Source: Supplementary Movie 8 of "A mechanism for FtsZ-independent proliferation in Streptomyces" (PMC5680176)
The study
The authors compare wild-type Streptomyces venezuelae, a bacterium that grows as branching filaments (hyphae) extending at their tips, with a mutant lacking the division protein FtsZ. They ask how the mycelium is organised and what happens to it when it is damaged.

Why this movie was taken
It is a wild-type example (example 1), started from spores and grown in GYM medium in a home-made agarose microfluidic device. Narrow channels (about 1 µm wide, running vertically) partly constrain the hyphae, but branches can escape into the space between agar and glass. Single panel, greyscale, FM4-64 channel only: the dye (0.5 µg/ml, in the medium) stains membranes. No lysozyme is mentioned for this movie. One image every 15 min, 69 frames, so about 17 h; played at 7 frames per second. No clock or scale bar is printed in the frames seen. The character-like outlines at right are probably device markings (not explained in the paper); they shift position between the first and last frames, so the field may move.

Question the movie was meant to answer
How do wild-type hyphae grow in the channels, and does their membrane staining change over time, where, and over what length of hypha?

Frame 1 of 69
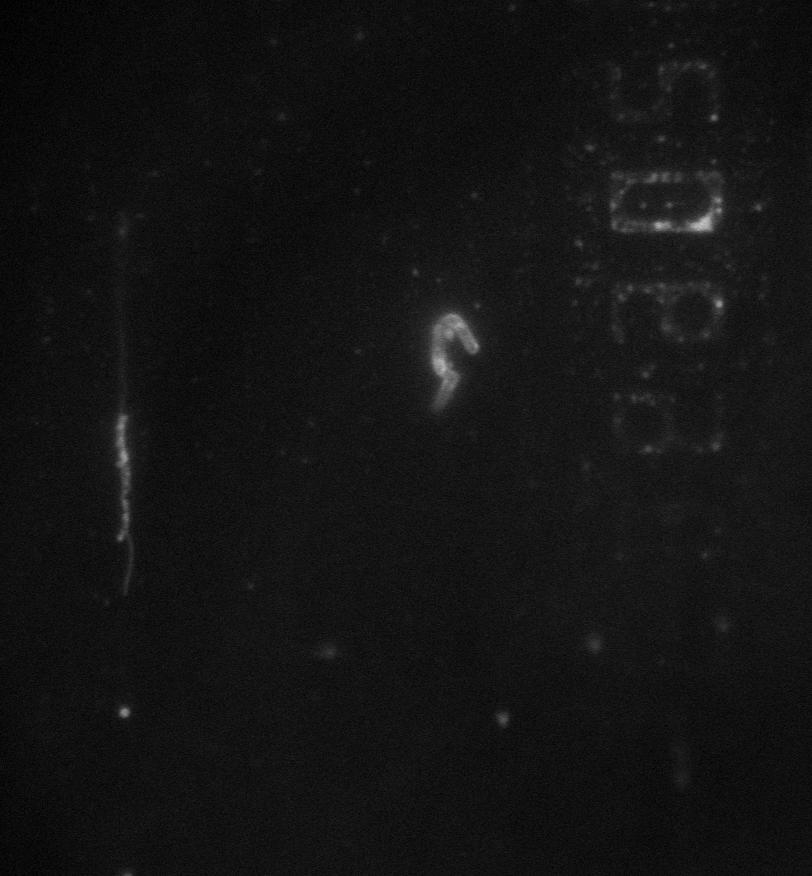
Streptomyces venezuelae grows as a branching hypha that, as known from other work, builds new wall and membrane mainly at its tips, where DivIVA gathers the growth machinery. FtsZ directs the cross-walls that divide wild-type hyphae into compartments and could limit how far damage spreads. FM4-64 fluoresces in lipid, so it outlines the plasma membrane; a sudden rise could mean added or folded membrane, or dye reaching inner membranes after the barrier fails.

At the start the mycelium is a short, hooked filament lying across a channel, membrane-stained along its edges, with brighter patches at its bends that could be septa, branch sites or overlap. Its genotype is uncertain: the caption says wild type from spores, but no spore body is attached, and a bright-field film captioned as ftsZ-mutant fragments shows this same filament. The captions may therefore be out of step, and this could be a mutant without cross-walls. A second filament lies along a channel, strongly and unevenly stained, then abruptly faint. Growth cannot be assessed from one frame.

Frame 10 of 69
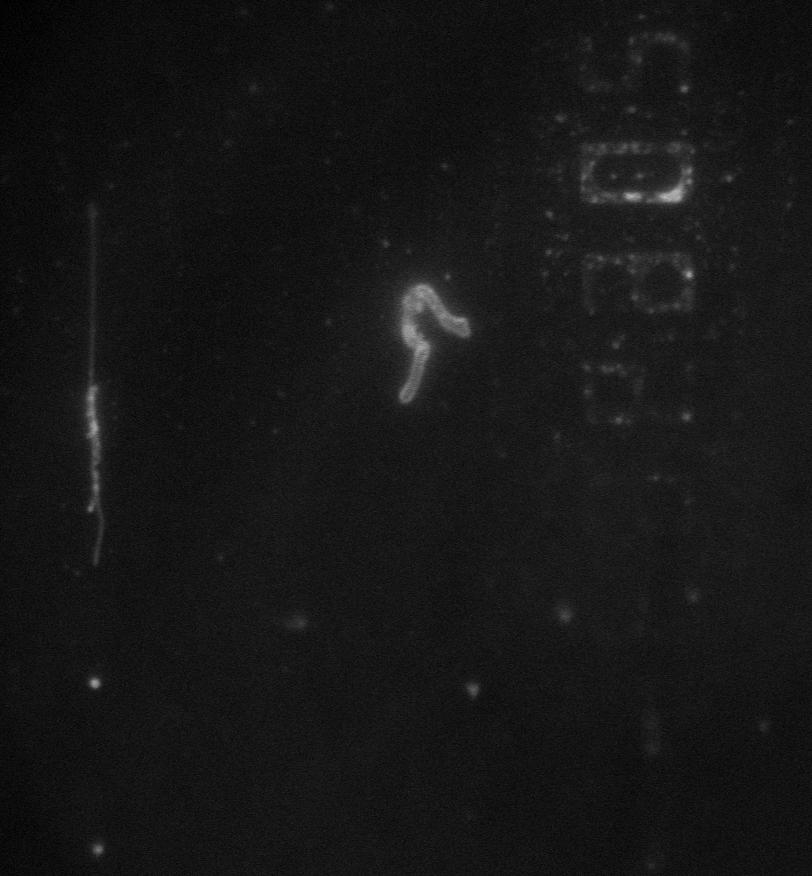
The hooked filament is alive and extending from both free ends. Over about 2¼ h, after allowing for field drift, each arm gains roughly two hyphal widths, while the older bend and kink keep their shape. This fits polar growth, in which new wall is inserted at the tip and the older wall behind stays fixed. The gain is slow, perhaps because the filament is just starting out. One arm has broadened and turned outward at its end, so its tip is either reorienting or beginning to fork. The other end was blurred at first, so some of its apparent gain may be focus.

Membrane stain stays along the cell outline, continuous around the tips, with no sudden brightening. The brighter patches persist at the bends, but I can't tell septa from overlapping membrane.

The channel filament neither lengthens nor changes its staining. In the companion bright-field film it is thin and pale beside the dense, dark growing filament, so it is probably dead, an emptied wall with membrane remains.

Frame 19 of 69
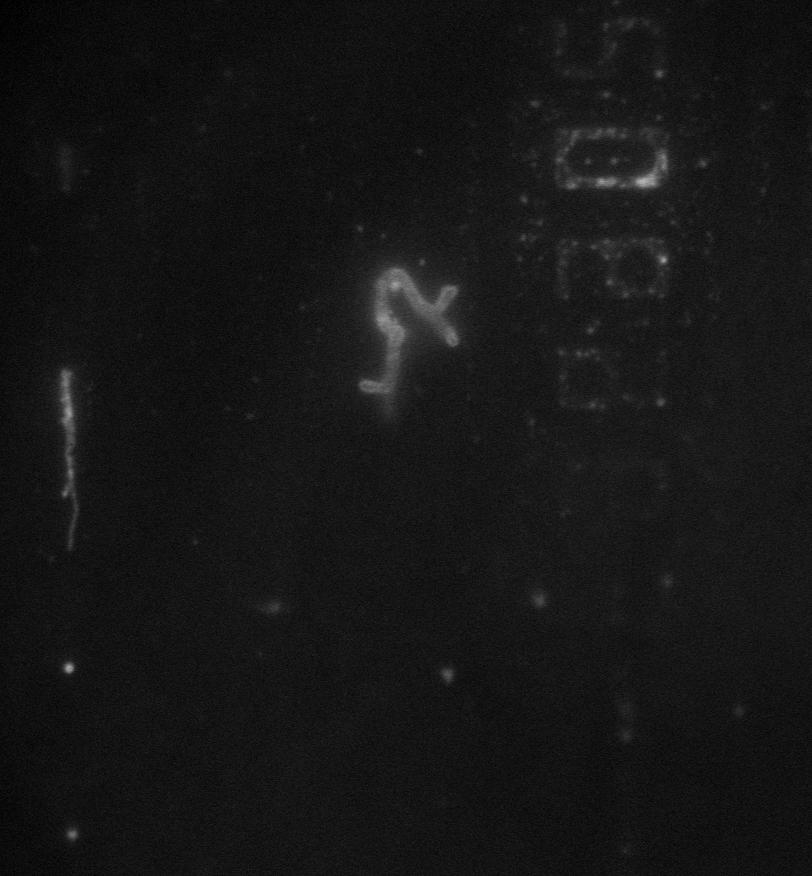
The young filament has doubled its growing points from two to four: each former end now forks into two tips, while the older bend and kink keep their shape. One arm forked first, from the end that had broadened, and both prongs are now about two hyphal widths long. The other arm later sent out a tip nearly at right angles, while a blurred extension continues ahead, probably growing out of focus. In other work, pieces of DivIVA split from a tip cluster and seed new tips behind it (PMC3297577); such splitting could explain both forks, though the protein isn't labelled here.

FM4-64 still shows no lasting bright stretch in the growing filament.

In the channel, one faint thread vanishes abruptly, late in the interval, and a diffuse patch appears just beyond its former end. It probably detached or collapsed, which fits a fragile membrane remnant better than an intact walled hypha. The strongly stained stretch does not grow.

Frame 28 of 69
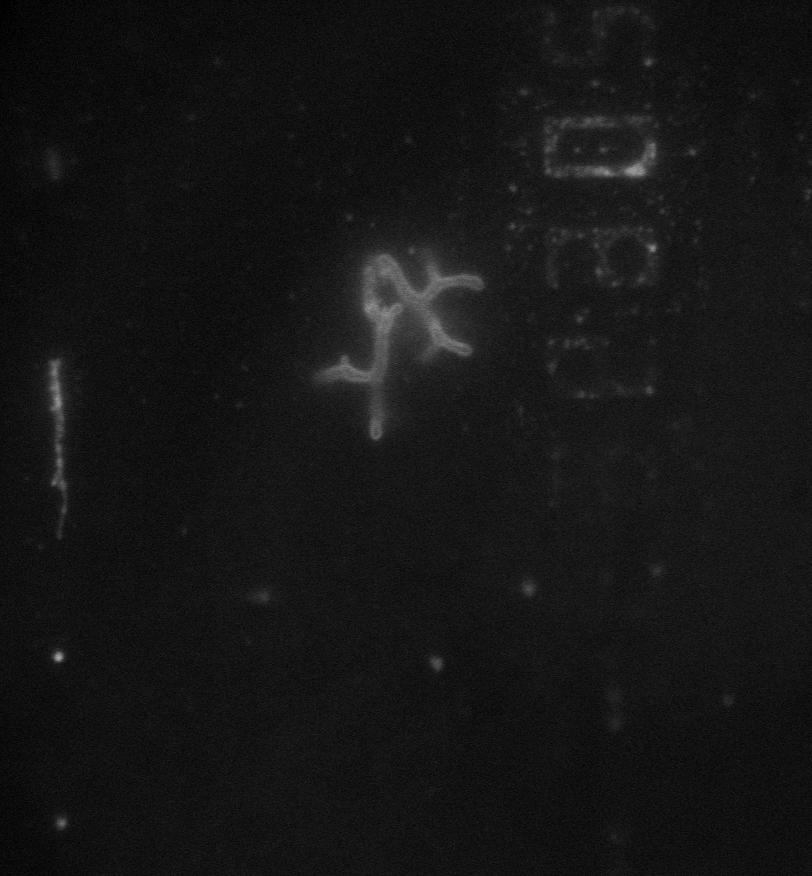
The young mycelium is expanding mainly by multiplying its tips: four have become about eight in 2¼ h, while each earlier tip advances only two to three hyphal widths. Because each tip adds its own wall, total growth can accelerate without any one tip speeding up. The downward extension has sharpened into a rounded, membrane-lined tip, confirming it as living hypha. The other arm's upper prong curves as it elongates, then a blurred branch appears near its base; the lower prong and the side arm also fork.

By the end, a short outgrowth also projects from the old kink. It is probably a true lateral branch, so old wall keeps its shape yet can start a new growth site, plausibly through a new DivIVA cluster. The bright patch there may have marked this site, but a septum isn't excluded.

FM4-64 staining shows no abrupt, bounded rise in the mycelium. The channel filament still doesn't grow; its remaining thread looks more beaded, consistent with decaying membrane, though focus could contribute.

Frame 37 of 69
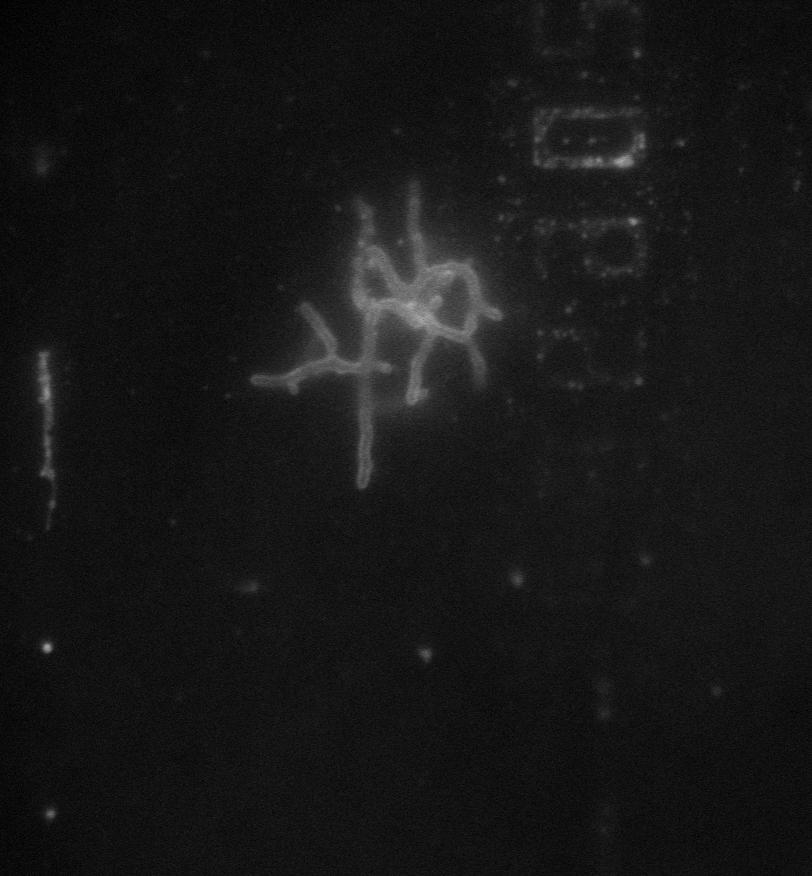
The mycelium now grows both by adding tips and by driving them faster: the downward hypha, the outer left arm and the upper branch each gain about four hyphal widths, roughly twice their earlier advance. Longer hyphae may supply each tip with more wall and membrane precursors, though adaptation to the medium could also explain this.

The kink outgrowth is now confirmed as a lateral branch, having extended across the older arm. Old hypha also sprouts a branch from the hook and, later, a stub opposite the left arm, bringing the visible tips to about a dozen. The upper right prong curls down until it meets the lower prong, closing a loop. This is probably contact or crossing; membrane outlines cannot show fusion.

FM4-64 signal rises in the central tangle as hyphae cross and a short process appears inside the loop. Stacked membranes explain this better than a damaged compartment. The channel filament is unchanged.

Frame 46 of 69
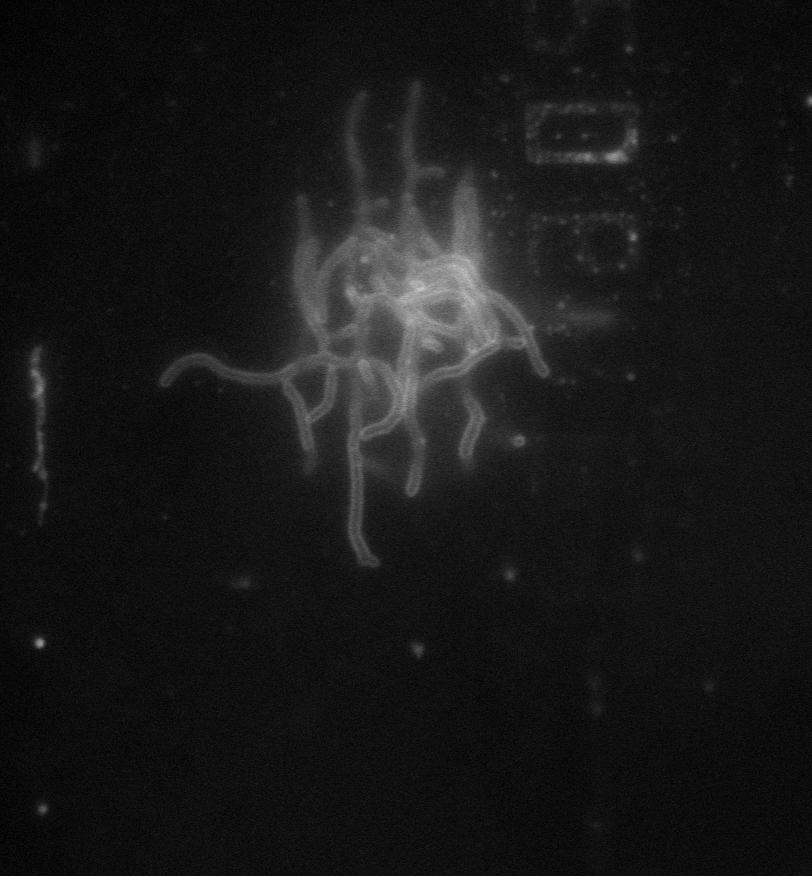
The mycelium has moved from a sparse branching network to a dense, interwoven one, with long leading hyphae radiating from a core that fills by lateral branching. The downward, left and upper leaders each gain roughly six hyphal widths, up from four, so the tips are still accelerating. Visible tips rise to about twenty, including new side branches on the straight upper hyphae.

The short process inside the loop proves to be a living branch: it elongates, meets the loop's inner side and runs along it, building a parallel bundle. A branch arching from the hook likewise reaches the left hypha and then follows it. The older walls probably deflect these soft-walled growing tips. Blurred columns and a small ring that appears late suggest hyphae growing out of the focal plane, the ring perhaps a tip seen end-on.

FM4-64 still outlines individual hyphae. The brighter core builds gradually with overlap, not as a sudden, bounded compartment. The channel filament remains arrested.

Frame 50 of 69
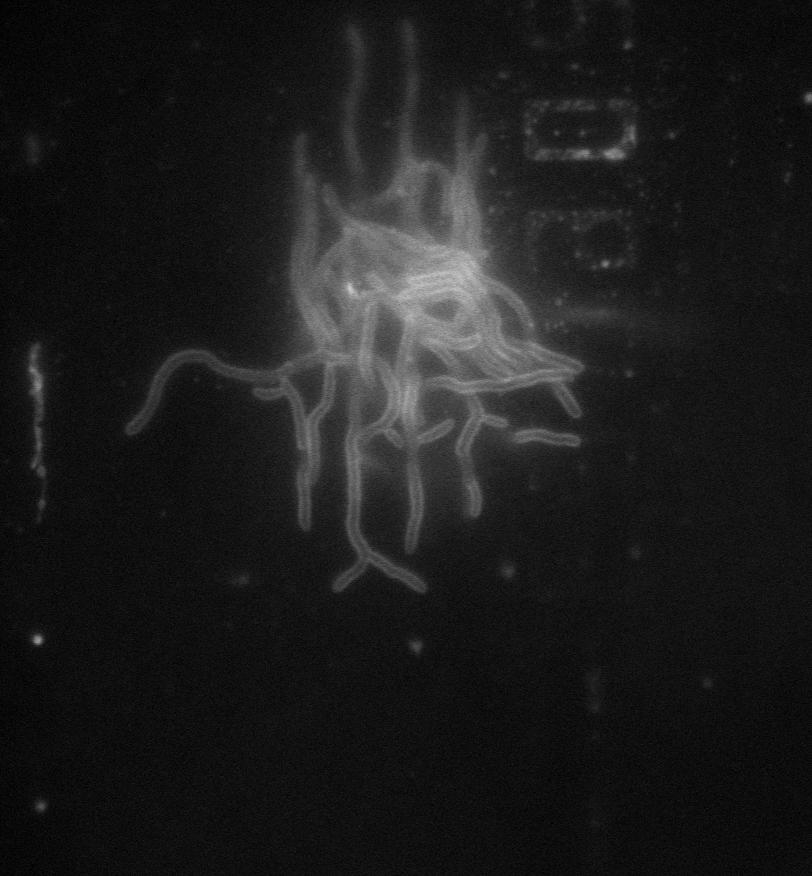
The mycelium is still accelerating. In one hour the left and upper leaders each gain about four hyphal widths, against about six over the previous 2¼ h. The downward leader's tip splits: what looked like a hooked end forks by half an hour in, and both prongs then elongate. The late ring was indeed a tip pointing along the viewing axis; it turns into the focal plane and extends outward as a membrane-lined hypha, and a nearby spot between the descending hyphae does the same.

The core is also expanding mechanically. Parallel hyphae multiply beside the loop, while the hypha bordering them below straightens and shifts outward. Old wall no longer stays in place here: turgor-driven growth of crowded hyphae probably pushes their neighbours, though the border hypha's own extension contributes.

FM4-64 still follows individual outlines. One small spot at the core's left edge brightens, but too locally to indicate a failed compartment. The channel filament remains arrested.

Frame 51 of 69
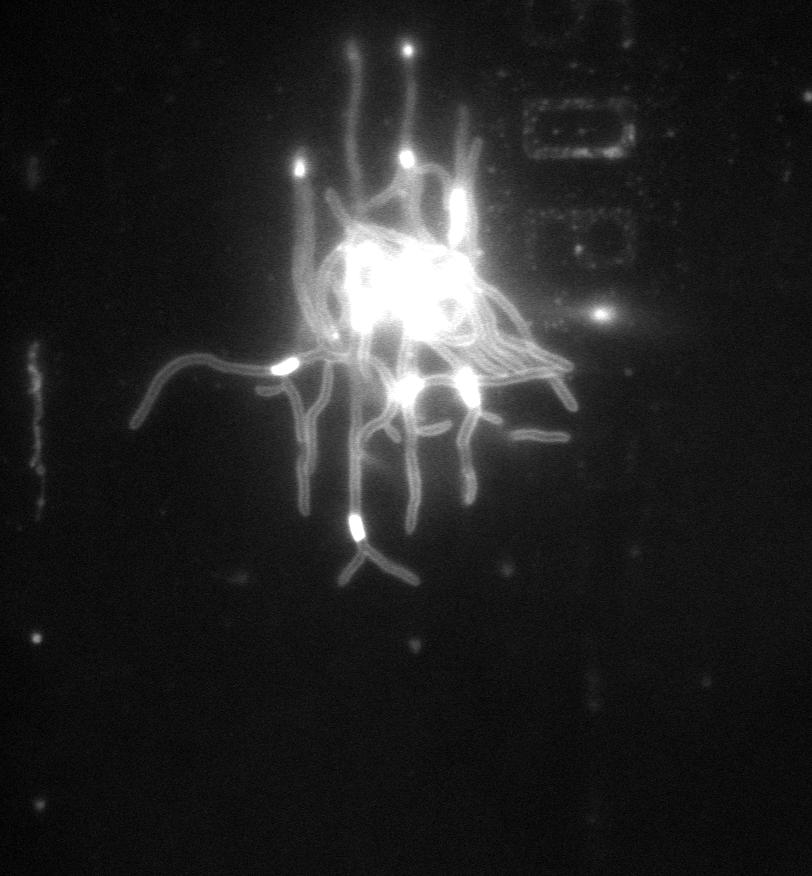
The whole mycelium has been injured abruptly: within 15 minutes its advance turns into retreat and FM4-64 surges. Tips in most directions draw back, some upper ones by more than a hyphal width. Turgor has probably fallen, letting elastically stretched walls recoil.

The core saturates. Further out, sharp-ended stretches two to four widths long light up, several beside branch points, with smaller spots at some upper tips. Hyphae between them keep their thin outlines but brighten too: the outer left hypha's membrane gains about half, while the dead channel filament does not change, so exposure isn't the cause. Dye has probably reached inner or collapsed membrane, most densely in the bright stretches.

No crossbar-like septum is visible in the sharply focused outer hyphae, although FM4-64 shows septa every few widths in other films of this set. One connected, unseptated cytoplasm, as in an ftsZ mutant, would explain why separate regions fail together. In a septate hypha of another wild-type film, one end segment lights up evenly and its neighbours stay dim. What triggered the injury is unknown.

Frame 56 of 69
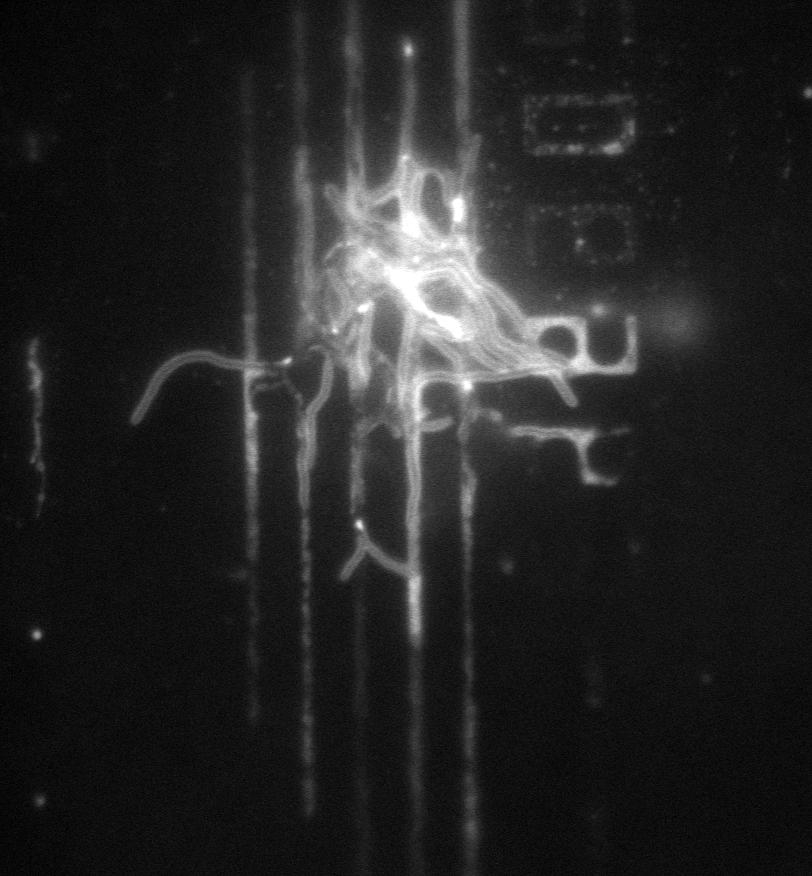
The injured mycelium is now lysing. For half an hour it stays arrested with its bright stretches intact, while even the outer left hypha's membrane keeps brightening, to about 1.8 times its level before the injury. Then material leaks into an engraved recess beside the core, and 15 minutes later streams run along several channels. They extend about twenty hyphal widths within one interval, far faster than tip growth, are patchy and lack rounded tips, so they are probably membrane spilling from ruptured hyphae.

As the streams appear, the bright stretches on the left arm and behind the downward fork shrink to spots, probably discharging membrane. Outlines near them then break into threads, and the trunk above the fork turns ragged. In bright field these hyphae remain dark, continuous filaments, so the membrane is collapsing inside walls that still stand and still hold dense material.

The outer left hypha and both prongs of the fork keep smooth outlines, but neither grows. With no visible septum beside them, membrane that resealed or collapsed unevenly could explain this as well as a cross-wall could.

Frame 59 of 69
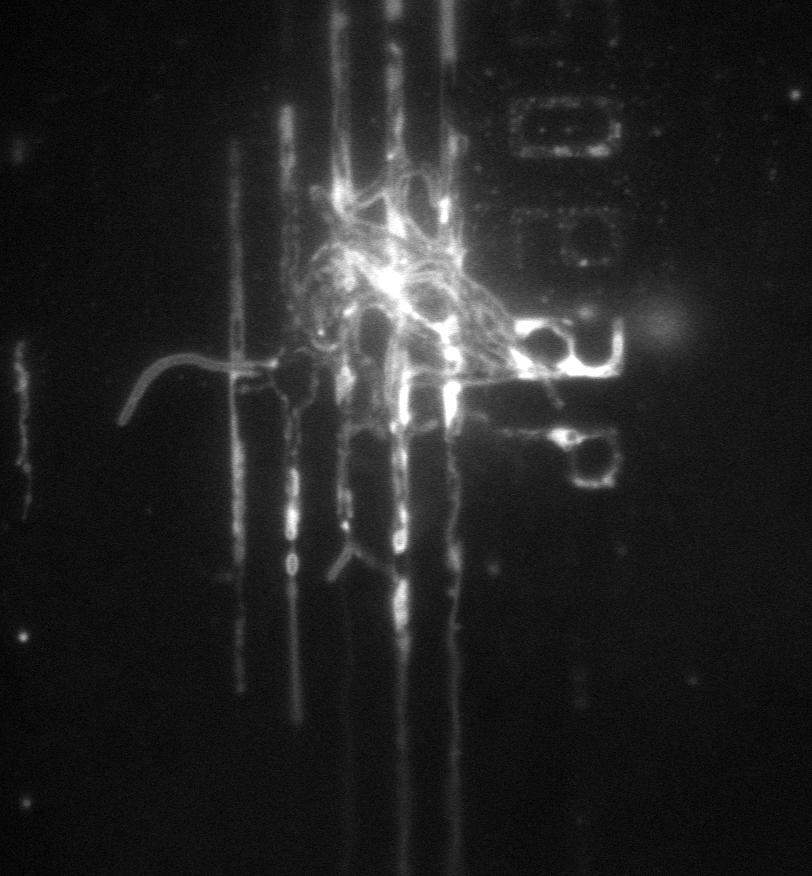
Collapse of the membrane is spreading piecemeal, but the loss of contents is mycelium-wide. The curved descending hypha left of the core collapses to a thread within 15 minutes, and so does the fork's right prong; the short branch below the border hypha withers over the next half hour, and core hyphae thin. The fork's left prong and the outer left hypha keep smooth membrane outlines.

Those smooth outlines don't mean health. In bright field, every walled hypha is still in place but paling together: the outer left hypha and the trunk each lose about a quarter of their contrast, while the old dead filament stays constant. Dense cytoplasm is probably leaking or being digested throughout, which fits one connected cytoplasm better than sealed compartments failing in turn. In other work, S. venezuelae without cross-walls is prone to lysis (PMC8748795).

Released membrane is regrouping: streams coarsen into bright plugs and a hollow oval forms in one channel, probably a lipid vesicle. The intense late FM4-64 patches probably report debris. No tip resumes growth.

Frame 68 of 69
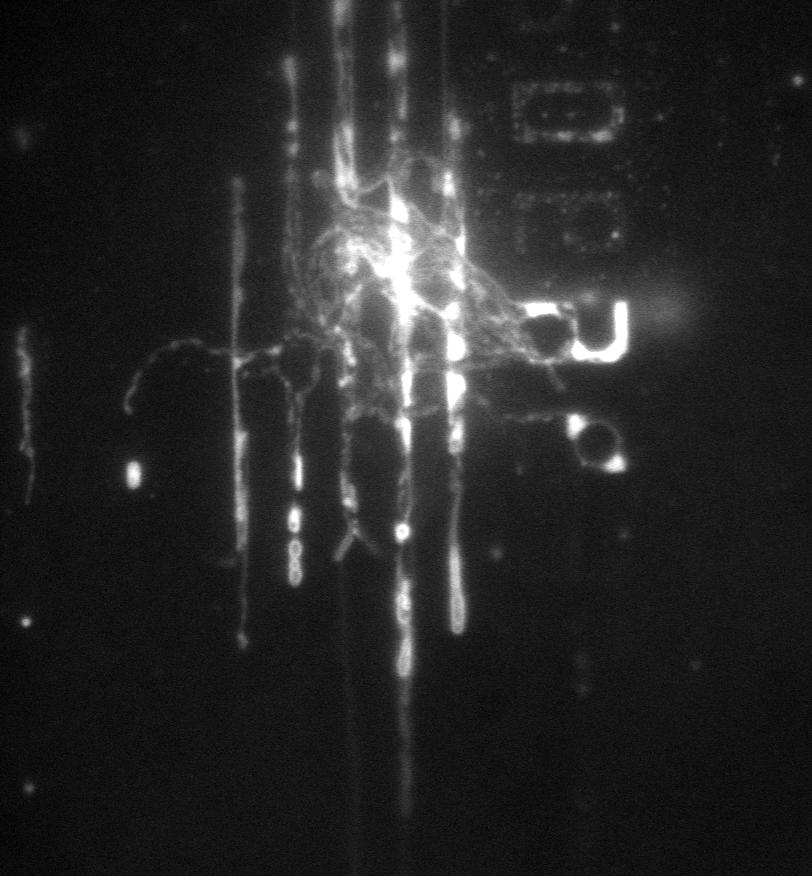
The outer left hypha has now emptied itself through its tip. In the first 15 minutes its smooth membrane tube has already withdrawn from the half nearest the core, leaving a thread, while the outer half is still smooth and a compact FM4-64 patch sits at its apex. In the next 15 minutes the rest of the tube is gone, and the patch lies a few widths beyond, in a channel. The contents therefore moved outward along the hypha and burst from the apex, where wall is newest and probably weakest. In bright field the wall remains as a pale filament and the patch is a dense body, so membrane left together with condensed cytoplasm.

Over the next hour or so the border hypha and core loop fade, and bright field shows the whole mycelium paling further. The fork's short left prong keeps a membrane outline but has lost most of its density too, so it is probably an emptied wall.

Several streams retract early into rounded bulbs and linked ovals, and membrane in the lower recess gathers into corners, probably by surface tension and fusion.

